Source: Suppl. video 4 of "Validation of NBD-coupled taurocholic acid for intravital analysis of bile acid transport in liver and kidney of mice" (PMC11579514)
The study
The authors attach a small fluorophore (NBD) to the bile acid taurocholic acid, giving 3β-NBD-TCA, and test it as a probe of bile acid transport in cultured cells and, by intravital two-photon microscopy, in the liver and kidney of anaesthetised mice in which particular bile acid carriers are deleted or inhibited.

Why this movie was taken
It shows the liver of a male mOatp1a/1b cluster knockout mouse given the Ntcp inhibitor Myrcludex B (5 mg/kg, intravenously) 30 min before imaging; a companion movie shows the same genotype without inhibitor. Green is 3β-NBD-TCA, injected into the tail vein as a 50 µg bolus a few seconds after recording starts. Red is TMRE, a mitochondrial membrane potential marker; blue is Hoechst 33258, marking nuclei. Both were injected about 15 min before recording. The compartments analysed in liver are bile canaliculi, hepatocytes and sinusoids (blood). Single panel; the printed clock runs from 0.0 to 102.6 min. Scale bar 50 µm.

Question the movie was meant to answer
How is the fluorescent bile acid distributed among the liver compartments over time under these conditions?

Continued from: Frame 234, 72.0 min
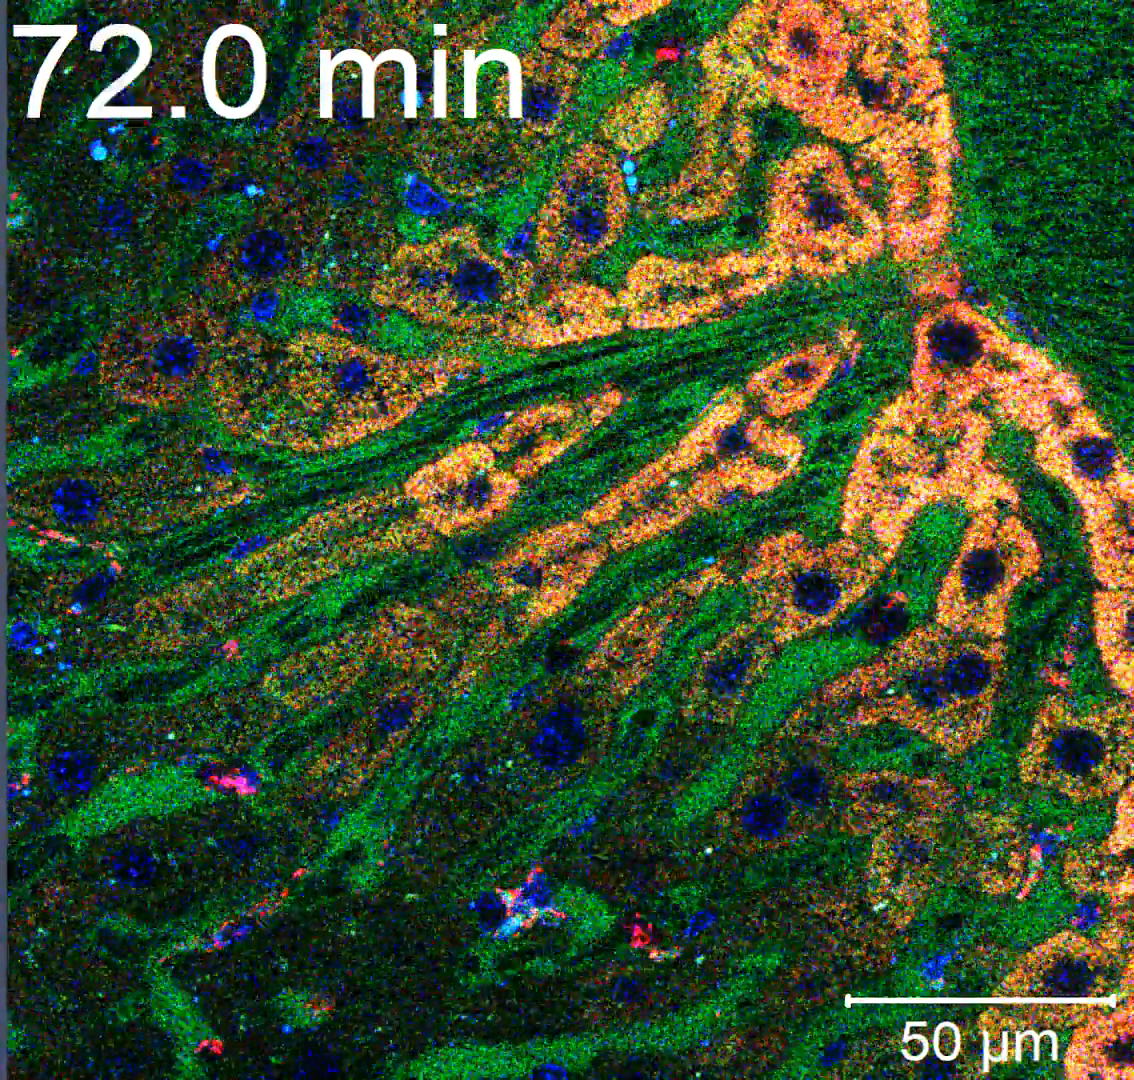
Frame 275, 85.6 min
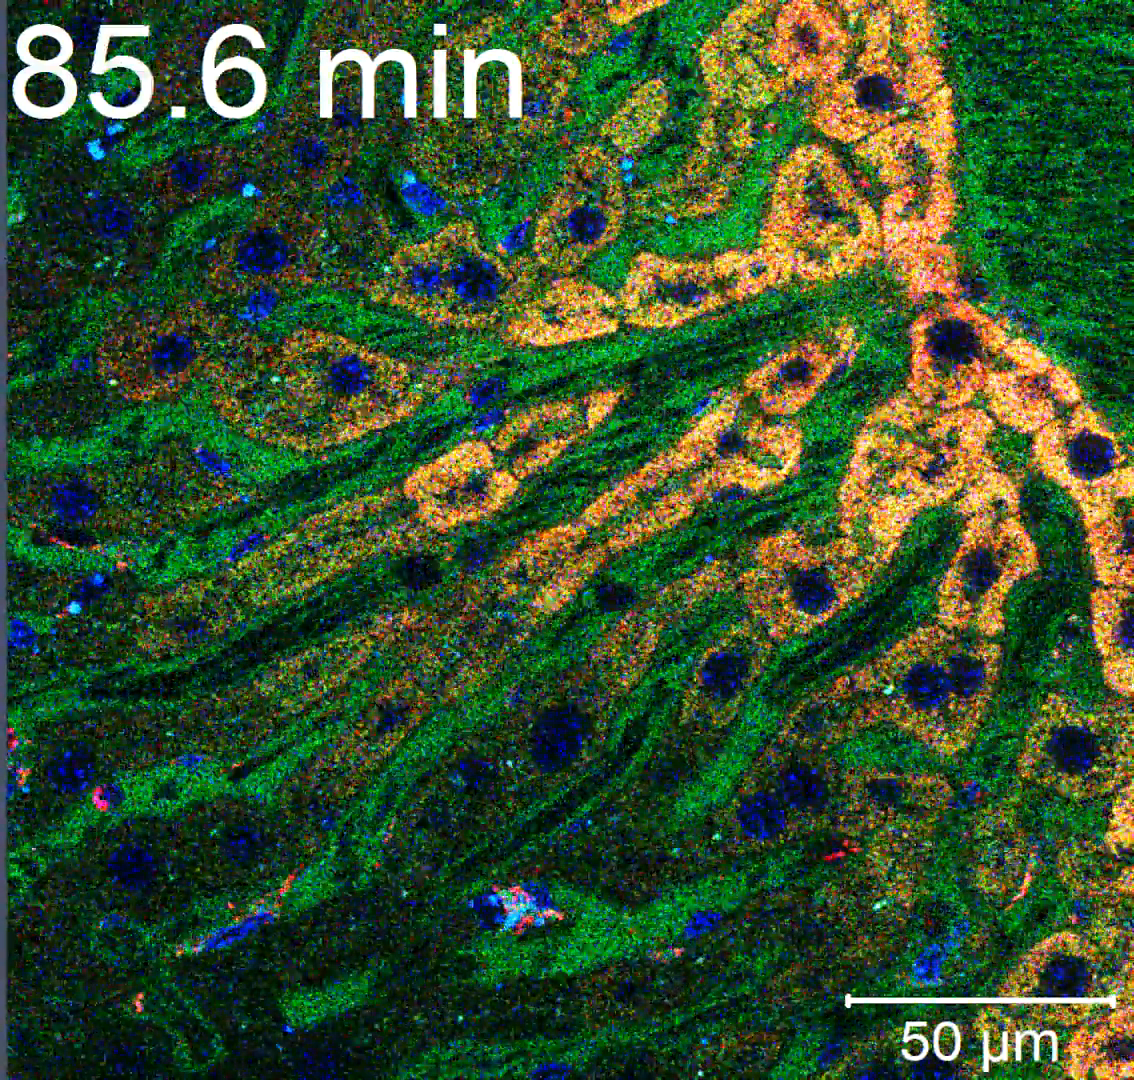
Restricted uptake still holds at 85.6 min, with no clear change in how the bile acid is distributed. Plasma 3β-NBD-TCA looks about the same as at 72.0 min, so clearance from blood is now too slow to separate from flow and depth variation. TMRE-poor hepatocytes stay darker than adjoining plasma. TMRE-rich cells near the vessel hold roughly the same probe signal while TMRE goes on falling, and the seams between them remain dark, so biliary export is still undetectable.

The presumed leukocyte near the vessel has left by 74.3 min, and red-cell streaks return to its sinusoid, consistent with a brief, partial obstruction. However, another dark, rounded body occupies the end of this channel at 76.6–81.0 min while streaks persist nearby, so such cells do not necessarily keep red cells out. It is gone by 83.3 min. Round TMRE-positive cells become scarcer in the sinusoids far from the vessel than an hour in, while the branched, probable Kupffer cell stays put, separating resident from circulating cells.

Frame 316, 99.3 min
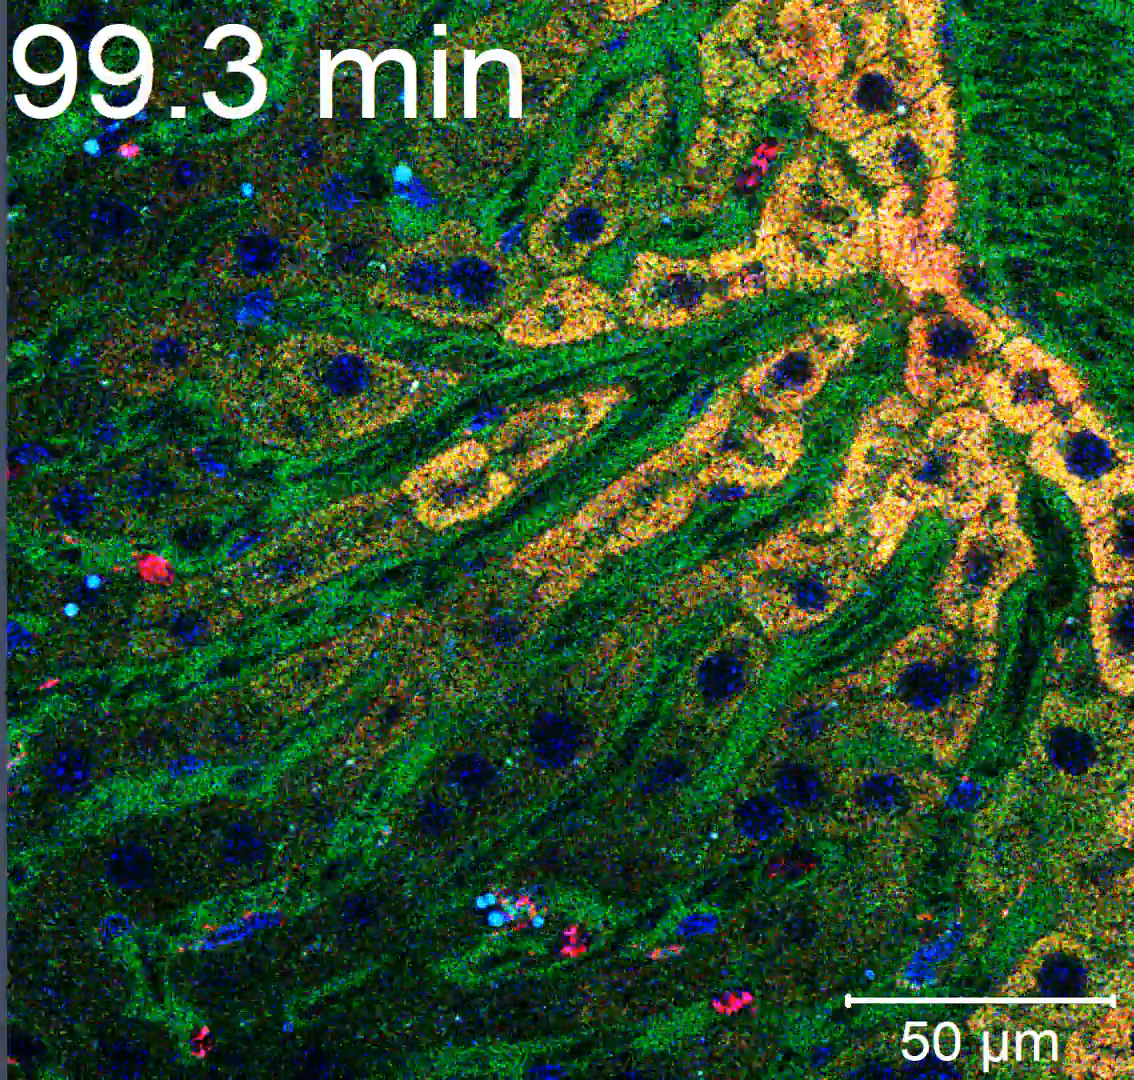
Restricted uptake persists to 99.3 min: plasma 3β-NBD-TCA is essentially unchanged since 85.6 min. TMRE-rich hepatocytes near the vessel hold their probe, with at most a marginal gain, and look more mixed because TMRE keeps declining. No canalicular network fills, so even about 100 min of exposure has not produced detectable biliary export.

The clearer change is in the sinusoids, where round or lobed TMRE-positive cells, probably leukocytes, are again more frequent in scattered positions than at 85.6 min. In one sinusoid, such a cell appears successively closer to the vessel from about 90 min to 95.6 min, pausing on the way, and is gone by 97.0 min. If it is one cell, it covers about 50 µm at roughly 9 µm/min on average, far slower than blood flow. If the vessel is a portal venule, that path runs against the stream and argues for active crawling; separate arrivals remain possible, since a second cell passes the same place. The return of these cells may reflect mild inflammation from surgery or imaging, but the cause is untested. A stationary cell packed with bright round inclusions, probably a Kupffer cell, remains in place.

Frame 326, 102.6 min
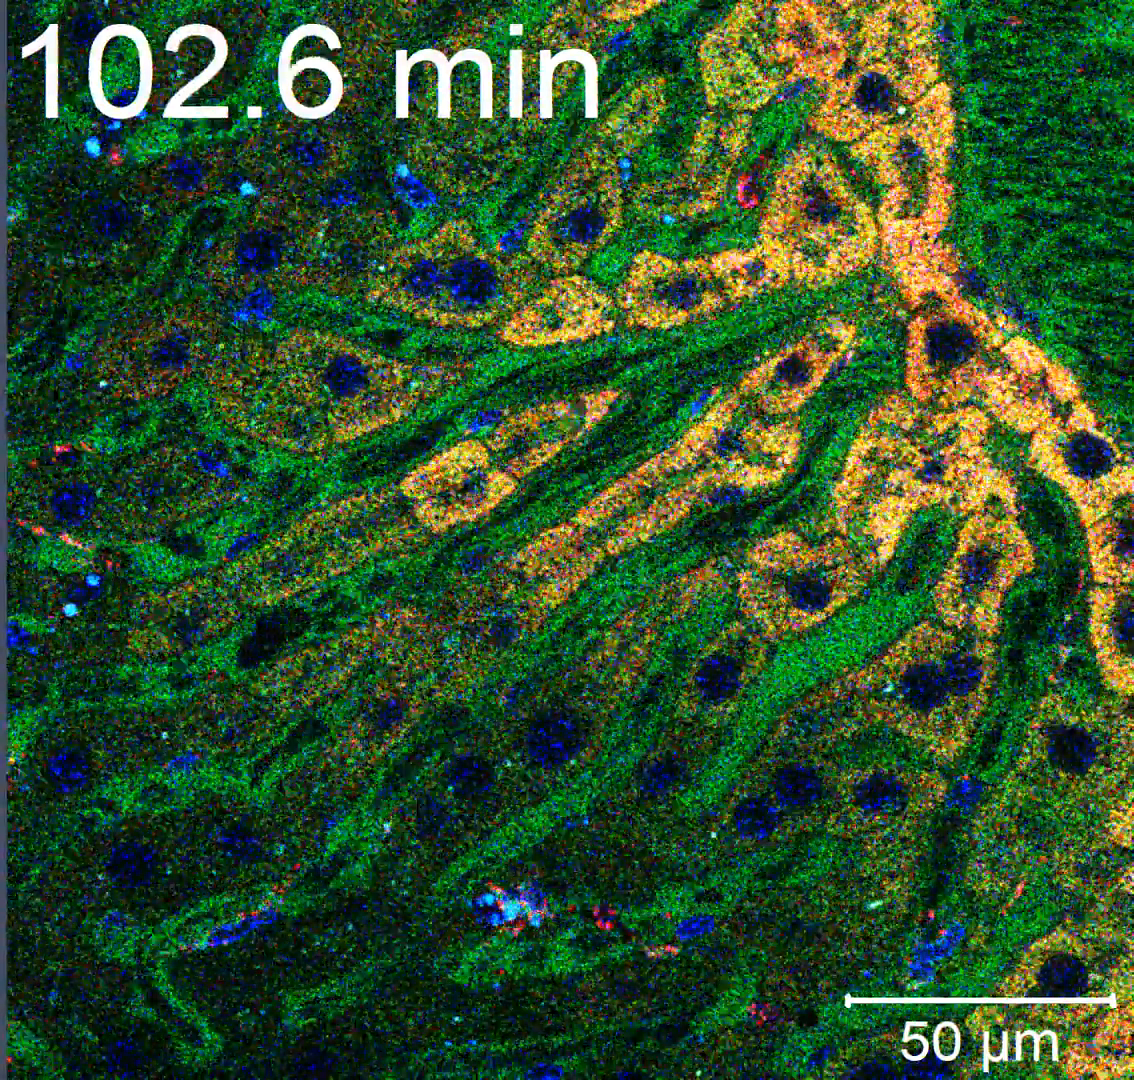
Uptake stays restricted to the end of recording: at 102.6 min 3β-NBD-TCA still labels plasma in the sinusoids and large vessel, TMRE-poor hepatocytes stay darker than it, and no canalicular network fills. Nothing has visibly redistributed in these last minutes. In the companion movies, either Oatp1a/1b loss alone or Myrcludex B alone leaves rapid uptake and bright canaliculi, so the retention here fits the combined loss of both routes. TMRE-rich hepatocytes near the vessel still hold the modest probe signal they gained earlier, so a slow residual entry exists there.

The immune cells remain active. Near the vessel, a TMRE-positive cell, probably a leukocyte, moves about 20 µm along its sinusoid by 101.0 min, then turns back, at roughly 10 µm/min both ways. Reversal argues for crawling on the wall rather than passive drift, supporting the earlier crawling interpretation. Mid-lobularly, another travels away from the vessel at a similar speed and leaves view by 101.6 min, which would be downstream if the vessel is a portal venule. The inclusion-packed, probable Kupffer cell stays put.

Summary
Hepatocytes normally take conjugated bile acids from sinusoidal blood, mainly through Ntcp with help from Oatps, and pump them into canaliculi. Here Oatp1a/1b is deleted and Ntcp should be blocked. At 0.0 min the blood is dark and TMRE shows polarised hepatocyte mitochondria, most strongly beside the large vessel, as reported for periportal cells (PMC8166722, PMC10902380). At about 0.4 min 3β-NBD-TCA enters the vessel and nearby sinusoids, and in slow sinusoids the front moves away from the vessel, so this is probably a portal venule; distant segments fill by 2.0 min. Plasma signal then falls to a little under half its early height above background by about 50–60 min, changes little afterwards, and still outlines the sinusoids at 102.6 min. TMRE-rich hepatocytes near the vessel slowly gain probe, mostly before about 45 min, and then hold it. TMRE falls in all hepatocytes, most completely far from the vessel, where cells barely gain probe and stay darker than plasma. No canalicular network fills at any time. Red-cell traffic continues throughout. Probable leukocytes come and go in the sinusoids, fewest around 75–88 min and more frequent again afterwards.

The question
The bile acid stays mainly in sinusoidal blood at first, enters hepatocytes only slowly and mostly near the vessel, and does not detectably reach canaliculi. The movie answers this clearly for blood and for the lack of bulk transfer into bile: compare 0.0 min with 3.6, 17.3, 58.3 and 102.6 min. For hepatocytes the near-vessel gain (17.3 to 44.6 min) is real in the probe channel, rising while TMRE falls and nuclei do not brighten, so spill-over and TMRE decline do not explain it; by the end it is about as far above its starting level as plasma is. Brightness is not concentration, and the route of entry is unknown. The companion movies show what each block does alone: with Myrcludex B in a wild-type mouse, or with Oatp1a/1b deleted and Ntcp free, hepatocytes light up within about 2–4 min, plasma clears and canaliculi become bright. Either route alone therefore suffices, and only the double block holds the probe in blood, with the caution that each movie is one mouse.

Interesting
1. Probe gain is strongest in the TMRE-rich hepatocytes beside the presumed portal venule and slight in TMRE-poor cells that see equally labelled plasma. This could reflect zonal residual carriers, first contact with incoming blood, or differences in retention or efflux. The pattern is clear, its cause is not. Test with zonal markers such as E-cadherin and glutamine synthetase, imaging without TMRE, higher Myrcludex B doses and an Ntcp and Oatp double knockout.

2. TMRE-positive cells, probably leukocytes, move along sinusoids at about 10 µm/min; one seems to go toward the vessel, probably against the stream, at 90–96 min, and one reverses at about 101 min. This suggests crawling surveillance or mild inflammation from surgery or imaging. I am moderately sure of crawling, unsure of identity and cause. Test with Ly6G or CX3CR1 reporters, adhesion-blocking antibodies and sham-imaged controls.

3. Plasma probe falls and then barely changes after about 50–60 min, just as the near-vessel hepatocytes stop gaining. Albumin binding, renal reabsorption or a near-balance of entry and exit could explain this once hepatic uptake is blocked. I am fairly sure of the persistence, less of the plateau. Test with timed blood and urine assays, unbound-fraction measurements and Asbt inhibition.

